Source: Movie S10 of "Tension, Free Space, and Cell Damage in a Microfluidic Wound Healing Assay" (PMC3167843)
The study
The authors grow mouse mammary epithelial cells (CLS-1) to confluency in a fibronectin-coated microfluidic channel 500 µm wide. Side-by-side laminar streams carry trypsin over one part of the sheet and culture medium over the rest, so cells are removed enzymatically, without scratching. They then film the remaining sheet and ask what free space does, apart from cell damage.

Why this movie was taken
It is an example run of the trypsin assay, one in which the authors suspect the trypsin stream was not steady. No other treatment is stated for it. Cells are stained with CMFDA, a fluorescent dye that labels live cells (grey/white here); it does not mark junctions or nuclei specifically. Single panel; the dark area at left in the first frame is cell-free space. Fluorescence through a 25x objective. The printed clock runs from 0 to 1 day 0 h 20 min over 147 frames, so about 10 min per frame if evenly spaced. Scale bar 100 µm. Cell density is not stated.

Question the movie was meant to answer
How do the cells of the remaining sheet behave over about a day beside the cleared space, individually and relative to their neighbours?

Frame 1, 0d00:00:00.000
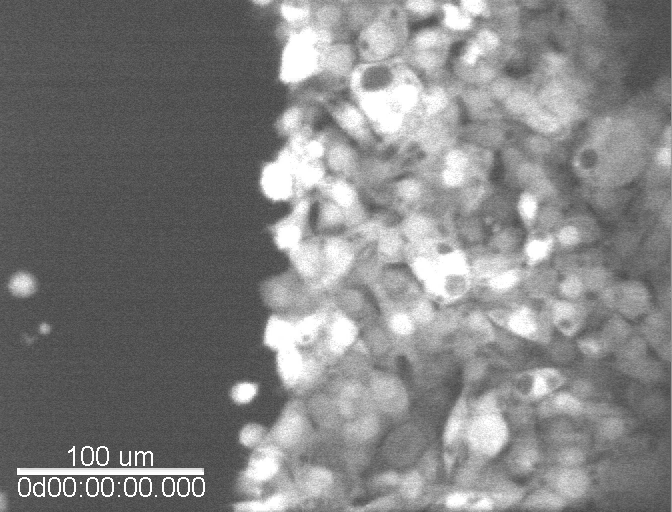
The system is a confluent sheet of mouse mammary epithelial cells, normally held together by cadherin junctions and anchored through integrins to fibronectin. In epithelia generally, a cell that loses its neighbours on one side can polarise toward the gap, extend a lamellipodium and pull on the cells behind, so the sheet advances while still joined. Trypsin clears space by cutting adhesion proteins rather than tearing cells, so the experiment asks whether free space alone sets the sheet in motion. An unsteady stream, as suspected here, could also have weakened adhesions in the cells left behind.

At the start the sheet has a nearly straight border, ragged only at the scale of single cells, as expected where trypsin met medium. Edge cells are mostly rounded and show no broad lamellipodia, so they have not visibly begun to migrate; partial loss of adhesion probably contributes to the rounding. A few round cells sit isolated in or beside the cleared space, probably detached or only loosely held. Behind the border the cells are tightly packed and retain CMFDA to very different degrees, which suggests differences in uptake, esterase activity or thickness. Several contain round dye-excluding compartments, probably vacuoles. Dye retention argues that most membranes are intact, but junctions cannot be judged from it.

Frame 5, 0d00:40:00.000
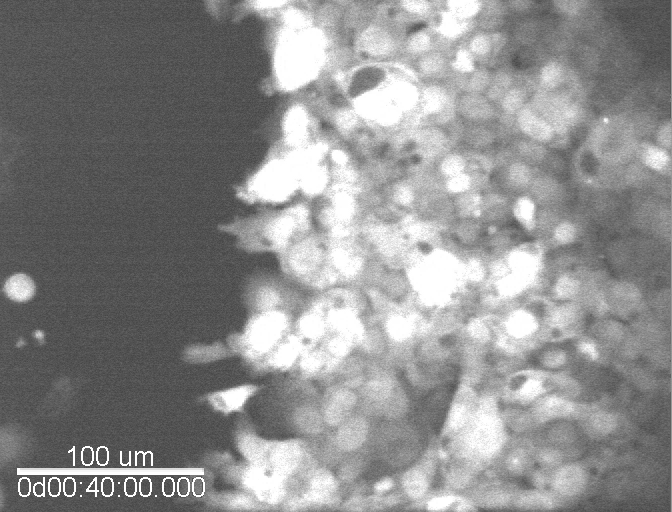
The border cells have switched from rounded to migratory within 40 minutes, with first outgrowths already visible at 10 minutes. Several now send tapered or finger-like processes into the free space, the longest reaching roughly 40 µm beyond the original border, while most cell bodies behind have moved much less. Protrusion therefore precedes bulk advance, as expected if Rac- and Arp2/3-driven actin assembly and new integrin-fibronectin contacts come first. The response is uneven: some border cells lead while neighbours, especially toward the upper edge, barely move, so the straight front becomes jagged.

The bright cell just outside the border elongates and becomes angular, so it is attached and spreading rather than loose as I suggested; the round cell farther out stays round. Dim, probably thin cytoplasm appears to enter the pocket behind the spreading cell by 40 minutes. Deeper cells mostly keep their places, so no collective flow is evident yet. One interior cell's large dye-excluding compartment disappears from view, perhaps by emptying or moving out of focus.

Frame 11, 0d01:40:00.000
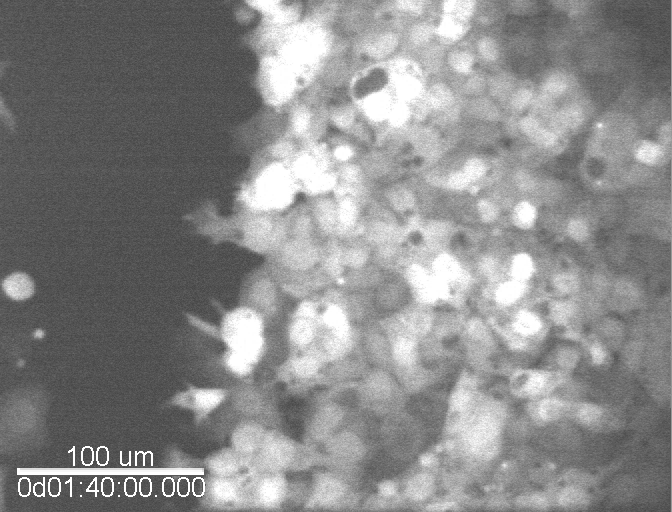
The border is now advancing, but each leader cell works largely on its own. The bright border cell withdraws its long finger within 10 minutes, then sends out blunt lobes and finally thin spikes from a compact body. The finger therefore did not mature into lasting adhesion, as I had implied; weak fibronectin contacts or trypsin-cut integrins could explain this, though normal exploratory protrusion could too. The cell body nevertheless moves about 10 µm outward and draws away from the bright cluster behind, with dim cytoplasm between them, so junctional contact cannot be judged.

Two other leaders progress more steadily: the tapered border process and the spreading cell each advance roughly 18 µm. Dim cells or lamellae largely fill the pocket behind the spreading cell, and a thin sheet emerges along the formerly quiet upper border. Followers are thus starting to take up space, while deeper cells mainly rearrange locally without clear collective flow.

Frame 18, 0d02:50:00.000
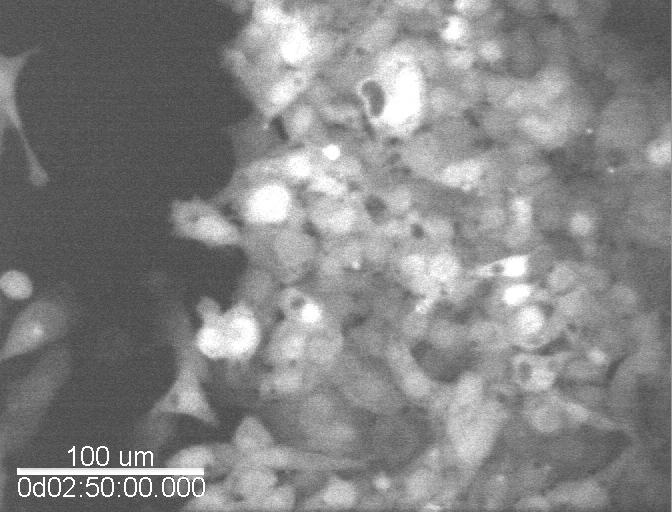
The front is loosening into individually migrating cells more than advancing as a joined sheet. The tapered leader has moved its body into its own protrusion, so it now lies almost wholly in free space, joined to the border only by a narrow rear. Its tip gained just about 8 µm, which fits contractile pulling of the body onto a front already anchored. The spreading cell flattens into a triangle and stretches along the border rather than outward. The pocket behind it partly reopens, so my reading that followers were filling it lastingly was premature.

The bright border cell still shifts outward by several micrometres, but its stalked, knob-tipped processes extend and retract repeatedly, probably because adhesions fail to stabilise. From 2:40 its compact body widens, and by 2:50 it has two lobes; a cell beginning to divide or two overlapping cells starting to part would both fit.

Cells in the cleared area elongate and send out long processes far from the sheet. Dim bodies spread near the lower far side, while another cell enters from beyond the field, so the gap has living cells on both sides; survivors or reattached cells are plausible sources. One remains round. Free space therefore permits motility, while inside the sheet only the cells just behind the border drift outward, by about 3 µm, and deeper cells reshape in place.

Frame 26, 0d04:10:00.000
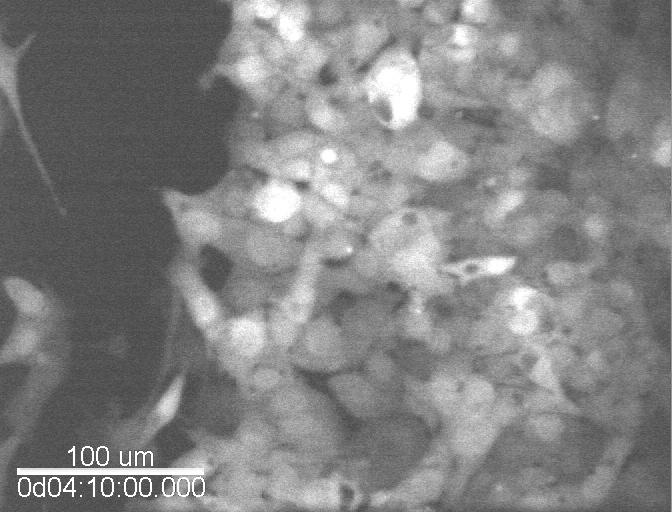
The border cells are re-establishing broad contacts rather than scattering, while the front itself gains little ground. The tapered leader's tip moves out only about 5 µm, but its narrow rear becomes a wide base continuous with cells on both flanks, so my earlier "loosening" now looks overstated.

The bright two-lobed border cell resolves into two bodies, with a cleft visible by 3:00 and clear by 3:20. The inner one stays round, about 22 µm across. The outer one finally keeps a protrusion: it lengthens along the edge and by 4:10 is a spindle reaching toward the leader, enclosing a small cell-free pocket. Its dimming fits spreading into a thinner shape, probably because integrin adhesions now hold. Division after the compact, rounded phase is plausible, but two overlapping cells sliding apart would look the same, since the dye marks no chromatin.

The spreading cell does the opposite. After 3:40 it gives up its triangle and contracts into a thick, brighter spindle with a long thin process, as if its side adhesions had released.

In the cleared area, the last round cell elongates against a neighbour, confirming it is viable, and the lone cell's process lengthens by about 20 µm. Inside the sheet, a compact bright cell dims as an elongated cell appears in its place, perhaps the same cell spreading. Outward drift stays at 3-4 µm within about 40 µm of the border and is slight or absent deeper.

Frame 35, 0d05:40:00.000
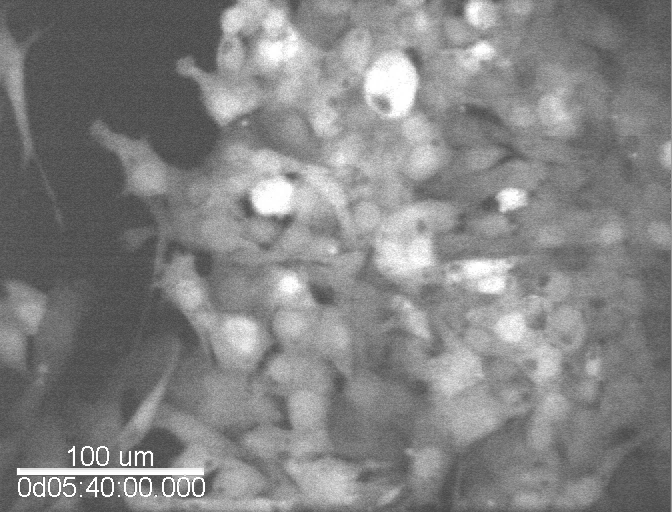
The tapered leader has become a persistent migrant, and for the first time a local group follows it. Over 90 minutes its tip advances about 50 µm and its body nearly 40 µm, obliquely outward past the upper border. A blunt lobe appears at 4:20, splits into spikes, then becomes a lobe again by 5:20. Repeated actin-driven protrusion with the body keeping pace fits adhesions that hold in front and release behind.

Cells fill the ground behind the leader while staying continuous with its base, and several interior cells stretch into long strips, probably pulled by or crawling with it. In other epithelia, followers pull on future leaders and established leaders pull on the cells behind (PMC6110746), but no force is measured here. Collective movement is thus present, though local. The bright round cell behind the leader stays put as small gaps open around it, suggesting neighbours slide past a poorly attached cell.

The bright spindle and its round partner scarcely advance, leaving only a thin strand toward the departing leader. Meanwhile, an upper border cell swings its body along the edge and redirects its process outward, showing that polarity remains individual.

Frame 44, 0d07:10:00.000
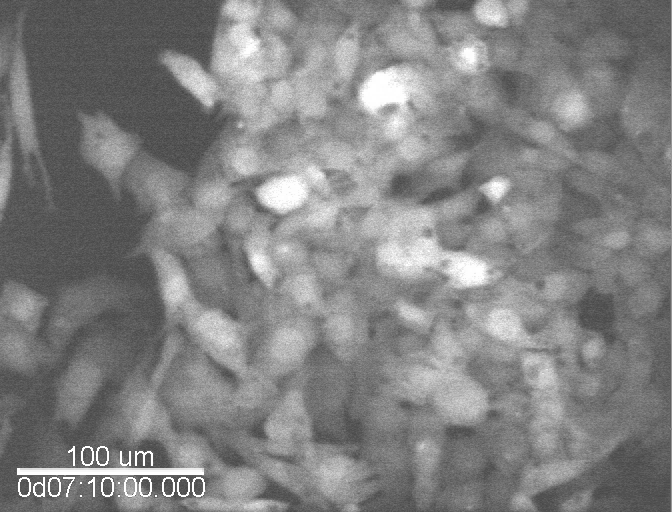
The leader pauses while its followers catch up, so the local outgrowth becomes a short multicellular finger. The leader's tip stops gaining ground after about 6:00, but its body comes forward roughly 25 µm, mostly by 6:20, and compacts. Broad followers fill in behind it, remaining closely apposed. Contraction onto an anchored front, plus followers crawling in, would explain this, though the dye cannot show whether junctions carry the pull. Interior cells as far as about 130 µm behind the old border also drift outward, by roughly 1-7 µm on average, so movement now reaches well beyond the border rows.

Below the finger, free space is being taken from the other side: broad, dim, probably thin cells spread across the cleared area, and by 7:10 their lamellae come within about 10 µm of the border.

The upper border cell chooses the solitary route: it withdraws its wide base between 6:20 and 7:00 and becomes a compact spindle extending almost wholly into free space, probably as rear adhesions release. The former spreading cell instead broadens its base and the pocket behind it closes.

The bright cell behind the leader elongates after its surrounding gaps briefly enlarge, so calling it poorly attached now looks doubtful. Deep in the sheet, a dark gap about 18 µm wide appears around 6:20 and persists; tension, cell loss or dye leakage could each produce it.

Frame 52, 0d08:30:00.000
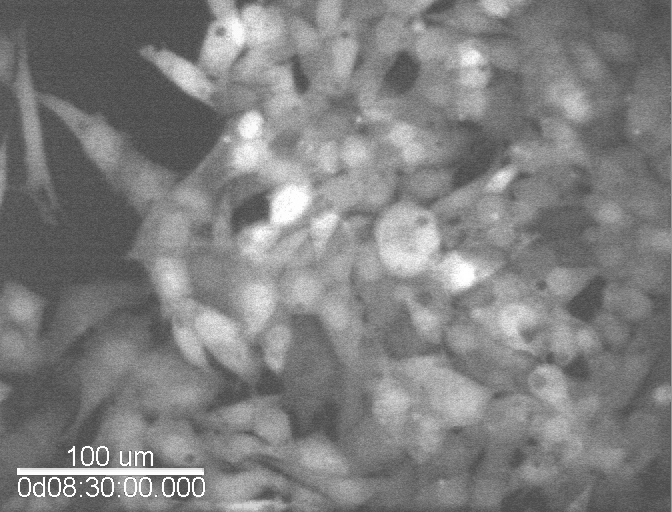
The sheet is opening internally while its leader resumes outward growth, which suggests that contacts are yielding behind the finger. After its pause the leader sends out a thin process by 7:40, which broadens by 7:50; its tip gains about 25 µm and nears the elongated cells in the cleared area. Its body stretches without advancing as far, again fitting protrusion before contraction.

Below the finger, the dim cells spreading from the cleared area reach the border cells by about 7:40. This is the first closure across the free space, and cells from both sides share in it; a thin dark seam between two of them stays uncovered.

Between 7:20 and 7:40, a gap opens beside the bright cell behind the finger, then widens to about 20 µm with stretched cells along its edge. A long strand near the front withdraws into a compact cell in the same window. Tension exceeding weak adhesion could explain both, but this movie measures no force.

Cell loss makes a second kind of gap: the brightest interior cell vanishes between 7:50 and 8:00, leaving a dark hole. Detachment or lysis is likely. Nearby, a bright vacuolated cell rounds to about 34 µm across, perhaps losing adhesion or swelling; division is not shown.

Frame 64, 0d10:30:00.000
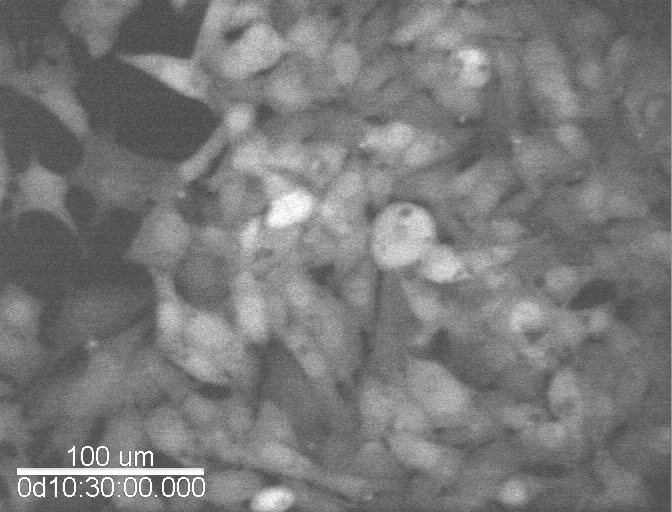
The sheet is resealing its interior while the leader bridges the free space toward cells on its far side. The gap behind the finger fills with a dim, probably thin cell by 9:10, and the larger gap near the upper border closes by about 9:30. My "opening internally" was therefore a transient phase: neighbours still spread into vacancies, although the deep gap persists, narrowed.

The leader's process meets the long free cell by about 9:30. That cell then shortens into a compact star, perhaps by releasing an end adhesion on contact. The leader's body moves outward roughly 30 µm, mostly after 9:30, leaving a thin, dim region linking it to the base. The cleared area is now divided into pockets, with another cell entering beyond the upper border. The dye cannot show whether these contacts become junctions.

The vacuolated cell stays round for two more hours without dividing, making ordinary mitosis unlikely; its retained dye argues against lysis.

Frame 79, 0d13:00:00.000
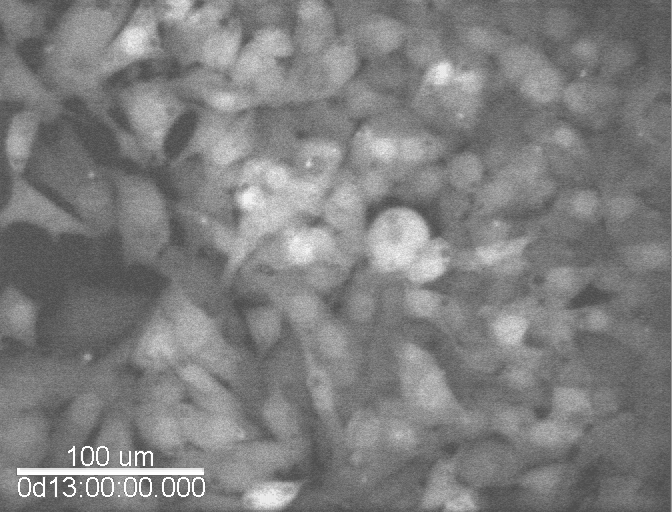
The sheet is closing its free space by bridging: a cell spans the pocket, and the remaining openings then shrink. The upper border spindle shows this best. After blebby, knob-like structures appear under it at 11:00-11:20, perhaps an unstable process of its own, it broadens and sends a stalk across to the opposite side by 11:40. That stalk splits the pocket, originally about 75 µm wide, and spreading cells on both sides reduce one half to a slit near 18 × 28 µm by 13:00. Crawling on exposed fibronectin fits this, though an actin purse string could contribute. The pocket above it largely fills too, while the lower one persists.

The leader's dim body keeps shifting outward, and the broad follower behind it elongates. The brightest cell behind the finger abruptly loses its compact signal between 11:40 and 12:10 without leaving a hole; spreading, or loss with rapid covering by neighbours, could explain this.

The vacuolated cell stays round but gains a dark margin, suggesting neighbours are losing contact with it. The deep gap remains.

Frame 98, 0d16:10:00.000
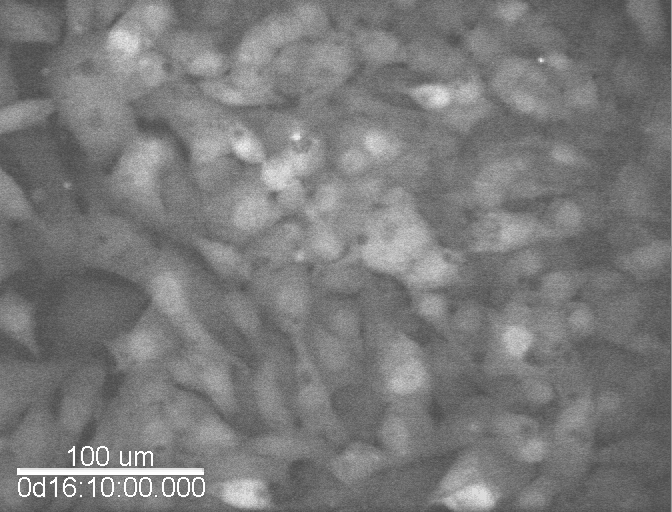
The sheet is now mostly knitting itself together, and its most suspicious cell turns out to be healthy. The large vacuolated cell holds its round form at 13:30, flattens on one side by 14:00, is angular by 14:40 and ends as a broad, dimmer polygon without its dark margin. Its retained dye and respreading fit temporary adhesion loss, with integrin contacts and cortical tension probably recovering, so my suggestion that neighbours were losing contact with it does not hold.

Closure is uneven. The slit beside the bridging cell first widens, then fills from its inner end after 14:00 to a thin groove, so it was not steadily shrinking. The deep gap, open since about 6:20, disappears between 14:00 and 14:40. Around the same time broad cells cover the upper part of the lower pocket. What remains there, roughly 60 × 45 µm, is not empty: it holds one of the dim cells that spread in from the cleared area, clearly brighter than free space and ringed by narrow dark margins. Only those margins are still uncovered, so the cell and its neighbours have stopped just short of meeting. Weak contacts or stalled crawling could explain that. Cells beside it stretch into roughly parallel strips, suggesting local alignment.

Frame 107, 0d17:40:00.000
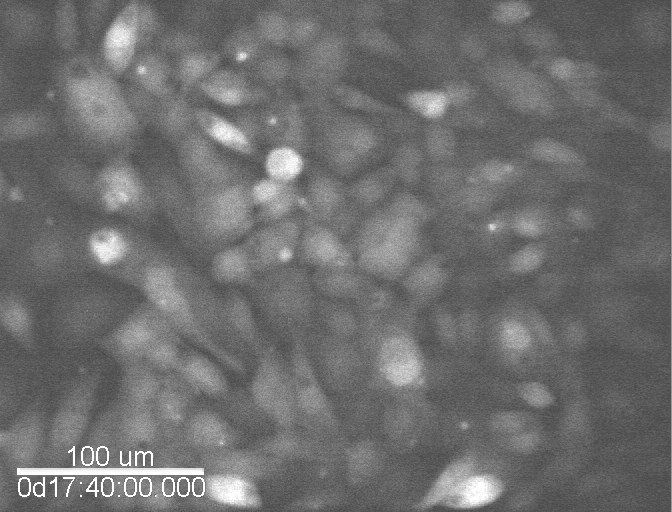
Two cells within the resealed sheet round up while their neighbours stay spread, so adhesion is now being lost cell by cell rather than along a border. One, in the bright central cluster, becomes distinct by 17:00 and is a smooth sphere about 19 µm across by 17:40. Mitotic rounding or detachment would both fit; no division is seen. The other appears between 16:50 and 17:00 as a small, creased bright body at the lower end of a broad cell near the former border, then moves about 20 µm away from it and is compact with dark inclusions by 17:40. A separate rounded cell crawling or being carried over the layer fits this better than the broad cell merely retracting; early death is possible, though retained dye argues against lysis.

The broad cell itself narrows and shifts outward, leaving dim cytoplasm behind it. The small gap above it widens at 16:20, then shrinks to a notch by 17:20, so neighbours still fill vacancies. In the lower pocket, the thin dim cell and its dark margins stay as they were.

Between 17:20 and 17:40 focus probably shifts toward taller cell bodies, so the sheet-wide dimming then does not show dye loss.

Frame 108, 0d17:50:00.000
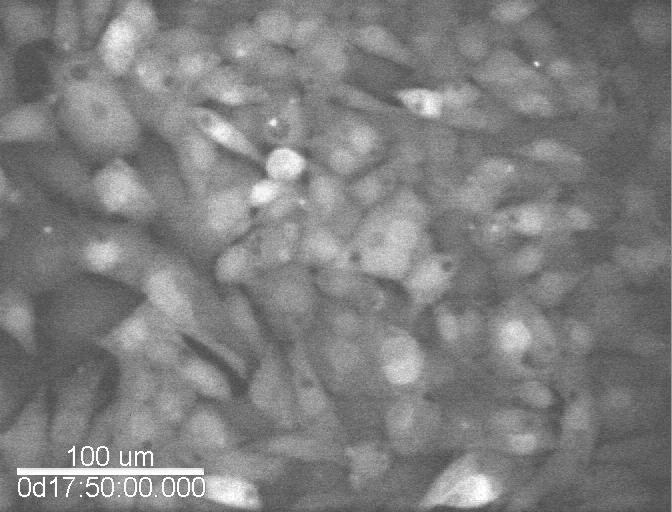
The sheet is essentially holding its arrangement over these 10 minutes: most cells keep their positions, and the sharper cell borders, vacuoles and cell-free slits reflect returning focus, not sudden separation. Free space therefore persists in places, as a gap of roughly 20 × 30 µm near the upper former border and a narrow slit between elongated cells below the front. The lower pocket is greyer than these openings and has darker rims, because the thin dim cell still occupies it; only the rims are uncovered.

The bright sphere in the central cluster is still about 19 µm wide, unsplit, and bright at both focal levels, which fits a tall, rounded cell with intact membrane. Mitotic rounding and adhesion loss both remain possible.

The creased bright body near the former border stays compact and shifts about 4 µm farther from the cell where it appeared. It looks smoother and dimmer now, but it has not spread, so focus is the simplest explanation. It behaves as a rounded cell, probably lying on or partly above the layer, rather than as a retracting part of the broad cell.

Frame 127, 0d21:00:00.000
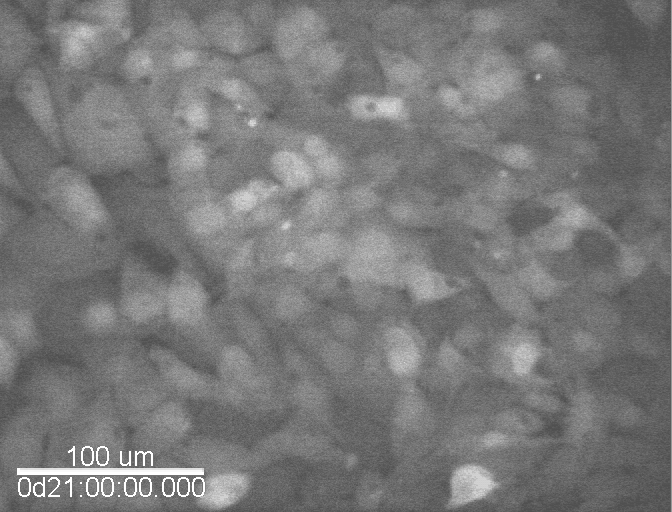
The sheet finishes covering its old free space while new openings appear within the cell layer, so closure and local yielding now run side by side. The slit fills by about 18:50, while the upper gap stays dark past 19:10 and closes between about 19:30 and 20:00. The creased round cell leaves the former border and travels roughly 35 µm over the thin dim cell in the lower pocket, mostly by 20:00. It stays round and compact while the dim cell remains visible around it, so it probably moves on top of that cell with weak attachment rather than filling a hole.

Deep in the sheet, a cell becomes star-shaped and by 19:20 carries thin processes spanning about 50 µm. Gaps 20-25 µm wide flank it by 21:00, beneath an arched strand. Neighbours pulling apart while it stays attached would fit, as would cell loss. Another dark space appears near the former border after 20:00, where one cell has shifted about 20 µm outward and others have drawn inward.

The bright sphere becomes a dimmer oval by 20:00 without visible cleavage, so temporary adhesion loss now looks likelier than mitosis. Sheet-wide dimming, probably bleaching or focus, makes its own dimming weak evidence of spreading.

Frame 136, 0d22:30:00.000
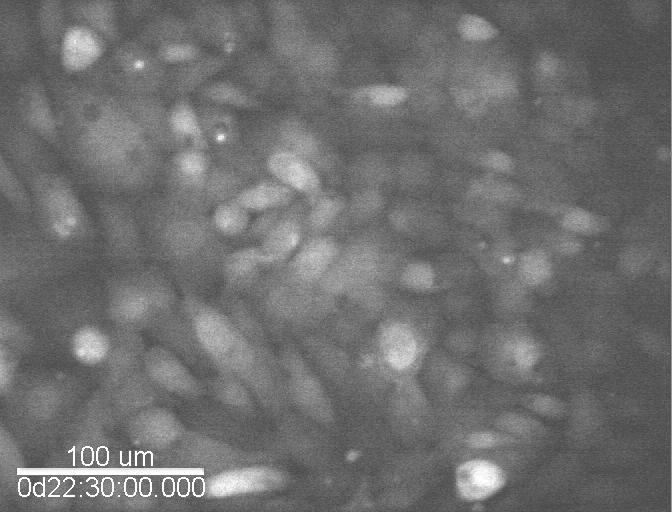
The sheet is covering its newest openings while individual cells still slip past one another, so local yielding remains reversible. The gap near the former border fills by about 21:20. Deep in the sheet, one flanking gap greys over by 22:00 and the other narrows to a crescent by 22:20, as the star-shaped cell draws out into a spindle. That weakens cell loss as the cause and favours temporary separation followed by neighbours spreading in.

A cell from an adjacent pair stretches, then shifts its body about 25 µm away, mostly between 22:00 and 22:20. A dark cleft opens beside its partner, fitting crawling with weak or released contact, though junctions are unmarked. Nearby, the round cell that crossed the lower pocket drifts on by roughly 15 µm.

Between 22:20 and 22:30 focus probably rises, so the sudden bright ovals do not show mass rounding, nor does the crescent's loss prove closure. The drifting cell and another near the central cluster brighten as compact spheres; both were already round in outline, so they probably sit high and are weakly spread, with dye retained.

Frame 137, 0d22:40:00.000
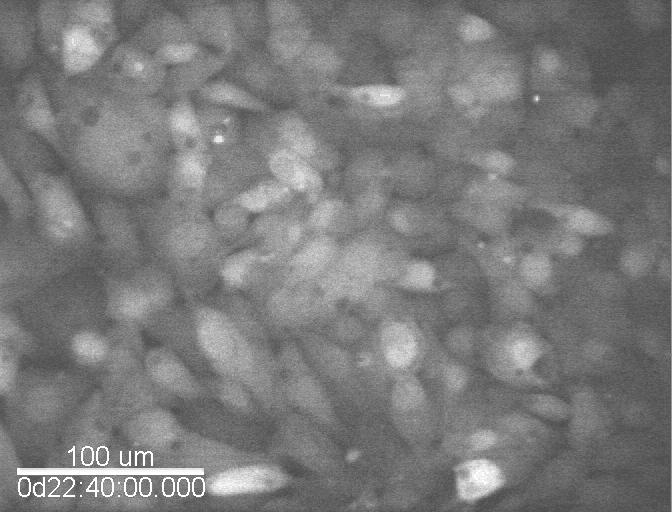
The sheet holds its arrangement over these 10 minutes, and most cell centres barely move. The sudden return of broad cell bodies and dark inclusions fits focus dropping back toward the spread layer, not cells respreading together. Deep in the sheet, a dark opening of roughly 20 × 10 µm is visible beside the spindle-shaped cell, probably the earlier crescent. That gap was therefore hidden, not sealed, and its neighbours have not yet finished covering it. A small dark notch also borders another rounded, bright cell nearby, so local contacts still look incomplete, though the dye cannot show junctions.

The round cell at the edge of the central cluster fades to a dim oval in place, while the isolated one stays compact, about 18 µm across. Different heights would explain this, supporting my view that some weakly spread cells sit high. Within the cluster, bodies swap prominence without clear travel, suggesting cells piled or overlapping there. The large vacuolated cell remains broad, roughly 50 µm across, and keeps its dye, consistent with an intact, well-spread cell.

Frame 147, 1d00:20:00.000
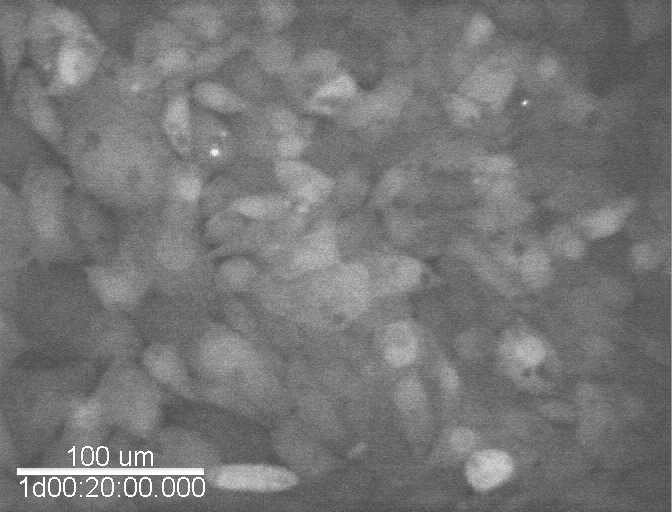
The sheet ends its first day largely continuous but still exchanging neighbours, so covering the free space has not stopped single-cell movement. The isolated round cell travels about 30 µm, mostly by 1d00:00, then stalls as a dimmer, less distinct body among spread cells. Since it appeared near 17:00 it has covered about 100 µm net, near 14 µm per hour, so it is the most persistent late mover. The vacuolated spindle near the upper edge steadily shifts roughly 20 µm and shortens, probably pulling its rear and front together as it crawls.

Deep in the sheet, the opening greys over while its spindle neighbour moves about 12 µm away, which fits other cells spreading in. Below the central cluster, a large elongated cell broadens. The dark area about 55 µm long near it is bounded by still darker slits, so it is more likely a thin, dim cell with uncovered edges than an empty gap.

The notch beside the bright cell resolves into two round inclusions in its cytoplasm, so vacuoles now look likelier than incomplete contact. Another bright angular cell rounds to about 26 µm after 1d00:00; mitotic entry or adhesion loss could explain it, and no division is seen.

